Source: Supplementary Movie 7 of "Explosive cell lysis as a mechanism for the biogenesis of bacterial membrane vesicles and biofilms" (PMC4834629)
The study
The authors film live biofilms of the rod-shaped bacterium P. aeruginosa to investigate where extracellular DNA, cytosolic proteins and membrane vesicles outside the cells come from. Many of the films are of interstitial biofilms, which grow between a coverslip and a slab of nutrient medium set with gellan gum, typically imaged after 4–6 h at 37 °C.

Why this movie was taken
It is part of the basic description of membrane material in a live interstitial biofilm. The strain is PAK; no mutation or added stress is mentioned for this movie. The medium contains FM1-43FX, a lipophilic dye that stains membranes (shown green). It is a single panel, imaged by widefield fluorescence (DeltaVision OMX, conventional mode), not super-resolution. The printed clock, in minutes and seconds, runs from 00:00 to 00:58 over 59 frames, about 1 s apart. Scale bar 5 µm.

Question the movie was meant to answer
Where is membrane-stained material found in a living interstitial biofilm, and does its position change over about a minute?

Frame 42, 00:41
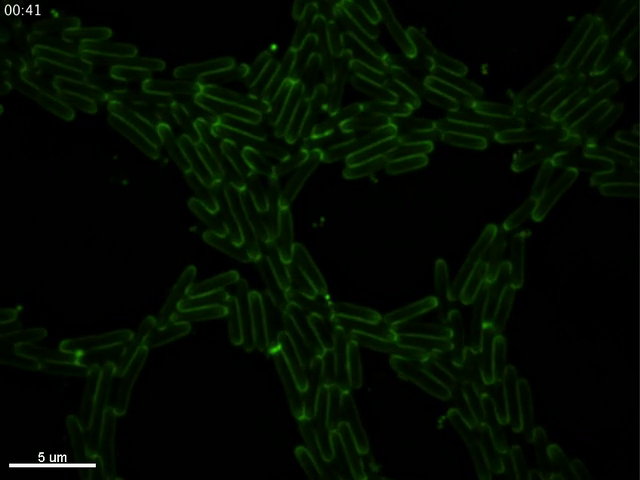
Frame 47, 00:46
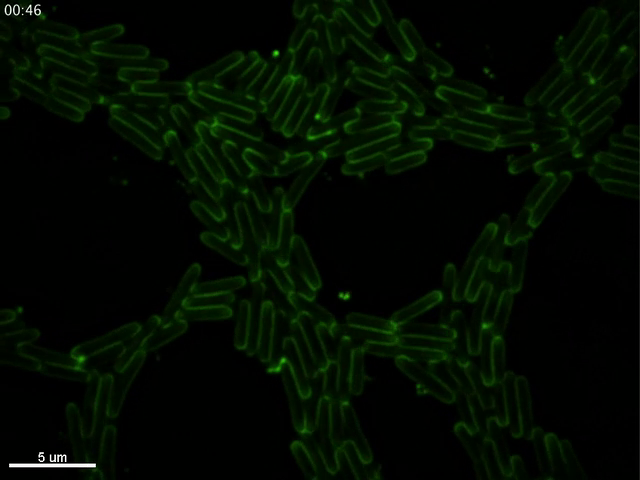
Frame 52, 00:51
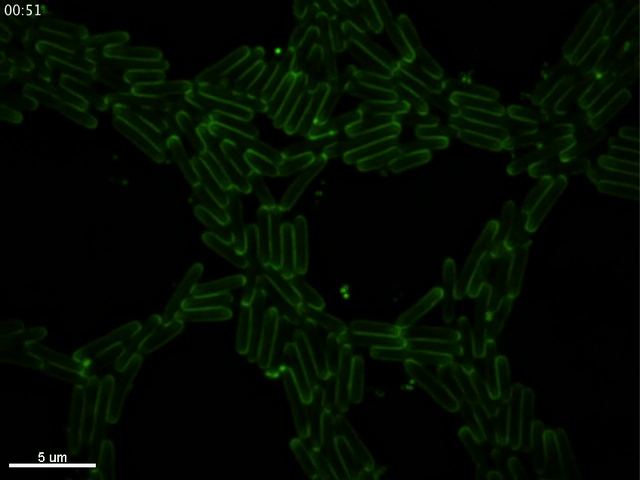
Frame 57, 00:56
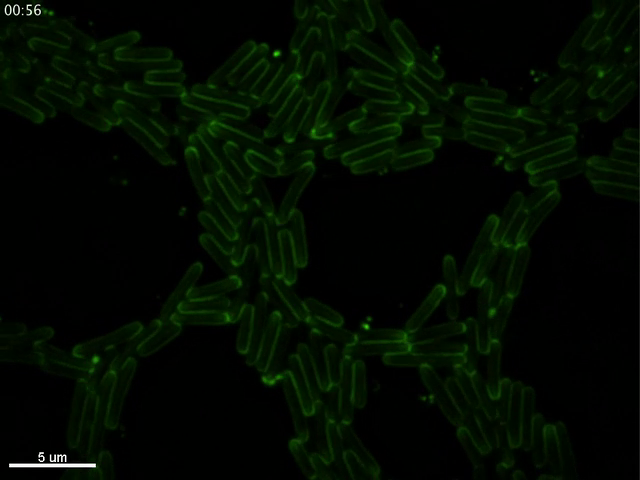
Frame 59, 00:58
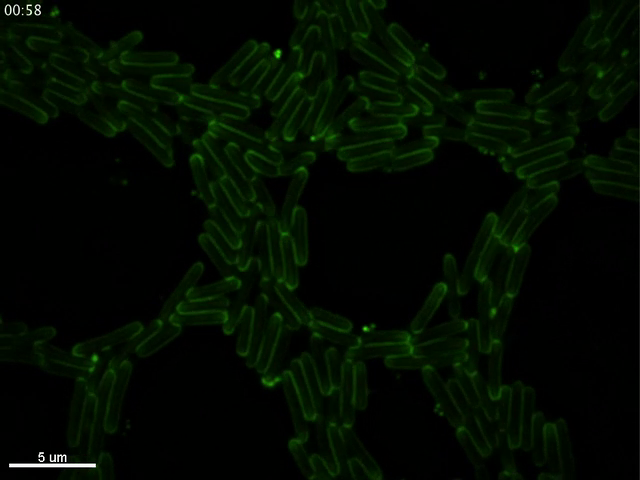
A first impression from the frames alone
A freed membrane cluster is confined to about a micrometre, escapes in one large step, then is nearly immobilised by cells. Frames: after release it moves within about 1 µm for several seconds in fluid with no visible cell touching it, steps about 2.3 µm between 00:53 and 00:54, and is nearly still beside the horizontal arm at 00:58. Established physics: a particle of about 0.4 µm in water-like fluid at 37 °C should have an r.m.s. two-dimensional displacement of roughly 2 µm in a second. The jump is therefore ordinary; the earlier confinement needs explaining. Inference: an unseen matrix strand (eDNA or polysaccharide) or a surface contact may hold it until it fails. The size is not measured, and identity across the jump rests on its brightness and grouped lobes.

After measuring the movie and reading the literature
Freed membrane particle held locally, then hops
In one case, a bright membrane particle freed from between bacteria jiggled in a patch about one micrometre wide for about ten seconds and then hopped two micrometres along the cell border, which fits something holding it locally and letting go, though what held it was not seen.

What cannot be tested comes first: the film has no matrix stain, no enzyme treatment and one image per second, so nothing here identifies what held the particle, and there is one event only.

The event is real. A bright membrane-stained body lodged at a cell pole comes loose around frame 44. For ten frames it stays in a patch 1.1 x 0.7 um, with a mean squared displacement near 0.4 um2 from the first second on. Between 00:53 and 00:54 it moves 2.26 um, four times its usual step. It is probably the same object: brightness matches and the old place empties at once. The 'near immobilisation' afterwards rests on two steps and I do not keep it. The lobes are not a measured cluster, since a fixed speck is one spot in 52 of 52 frames while moving objects show one to three.

The dark gap should not be assumed to be open water. Of 419 detections clear of cell edges, 411 lie within 1.5 um of a cell and none beyond 2 um, although half of that area lies farther out; implanted spots of similar brightness would have been found, dimmer ones would not. I infer a thin wet rim where cells lift the gel, consistent with shallow furrows reported for such biofilms, but tethering to cells would give the same pattern, and these are repeated detections.

I first took this rim to be explanation enough. Simulation said otherwise: a particle free inside the rim and as mobile as observed would spread farther along the border. Rim-only motion matches the two measured numbers in at most about 11-15% of runs with modest position error; a local trap matches in about 55%. The trap was fitted after the fact, and with large position error the rim reaches 32%, so the preference is moderate. The hop is then best read as release, or a push: a cell edge comes within 0.4 um just before it.

A second bright particle did not show such a plateau, and neither other movie opened offered a fair repeat. The source paper already reports dynamic particles and chains tethered to cells. What remains new is one measured hold-and-hop track. The reader's need for a holding force is therefore supported moderately; the eDNA or polysaccharide strand is untested. Faster imaging, gel-height imaging and DNase would decide.

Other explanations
1) Thin rim around cells plus slow diffusion and a push by a cell, about 0.25. For: of 419 spot detections more than 0.5 um from a cell in the interior of the field, 411 (98%) are within 1.5 um and 0 beyond 2 um, though about 53% of the area beyond 0.5 um is beyond 1.5 um; holds for brighter spots (peak >=35: 174/177; >=60: 76/76), background is flat (0-1) with distance, and implants of peak >=22 were found 51/51 (peaks 12 and 18: 0/51, so dimmer material is untested). Against: simulation above; and the halo does not discriminate, since tethering to cells would also keep particles near them. Detections are repeated over frames, not 419 separate particles; the mask fails at thresholds 20 and 30 where cell bodies drop out, and one fixed speck 1.5-2.3 um out was excluded.
2) Uniform slow diffusion of a large body, about 0.1. It needs D of about 0.05-0.1 um2/s, over tenfold below water for 0.3-0.5 um spheres (1.3-2.2), and makes the 2.26 um hop very unlikely without a push.
3) Different particle after the hop, about 0.07.
4) Drift or splice, <0.02.

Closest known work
PMC4834629 (source, opened): nearest; already reports dynamic particles and particles tethered in chains to cells. Left as new: one measured hold-and-hop track and the distance-from-cell count. PMC5253354 (opened): interstitial biofilm furrows average 0.2 um, at most 0.5 um deep, cells 0.68 um tall; concerns cell movement, not particles. PMC3710876 (Gloag furrow/eDNA paper as recalled): tried, not available. PMC10938137 (abstract only): lipid vesicles tracked in agarose; no cells. PMC4158809, PMC3110197 (abstracts only): vesicle chains and nanopods; no hold-and-release motion.

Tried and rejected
Rim confinement as a sufficient cause: rejected as first choice after simulation. Earlier count of 962 spots (99.2% within 1.5 um) dropped because 543 lie within 0.5 um and may be cell edges. Lobes as proof of merged exposures: 22.8% of groups have 2+ lobes against 11.6% in time-shuffled spots, which real clusters would also give; left open. Second bright particle: MSD rises 0.11 to 0.80 um2 over 1-8 s, so confinement of that kind is not general. Border spots gave false far detections (cells cut by the frame), so the border was excluded. Movie 2 halo count unusable.

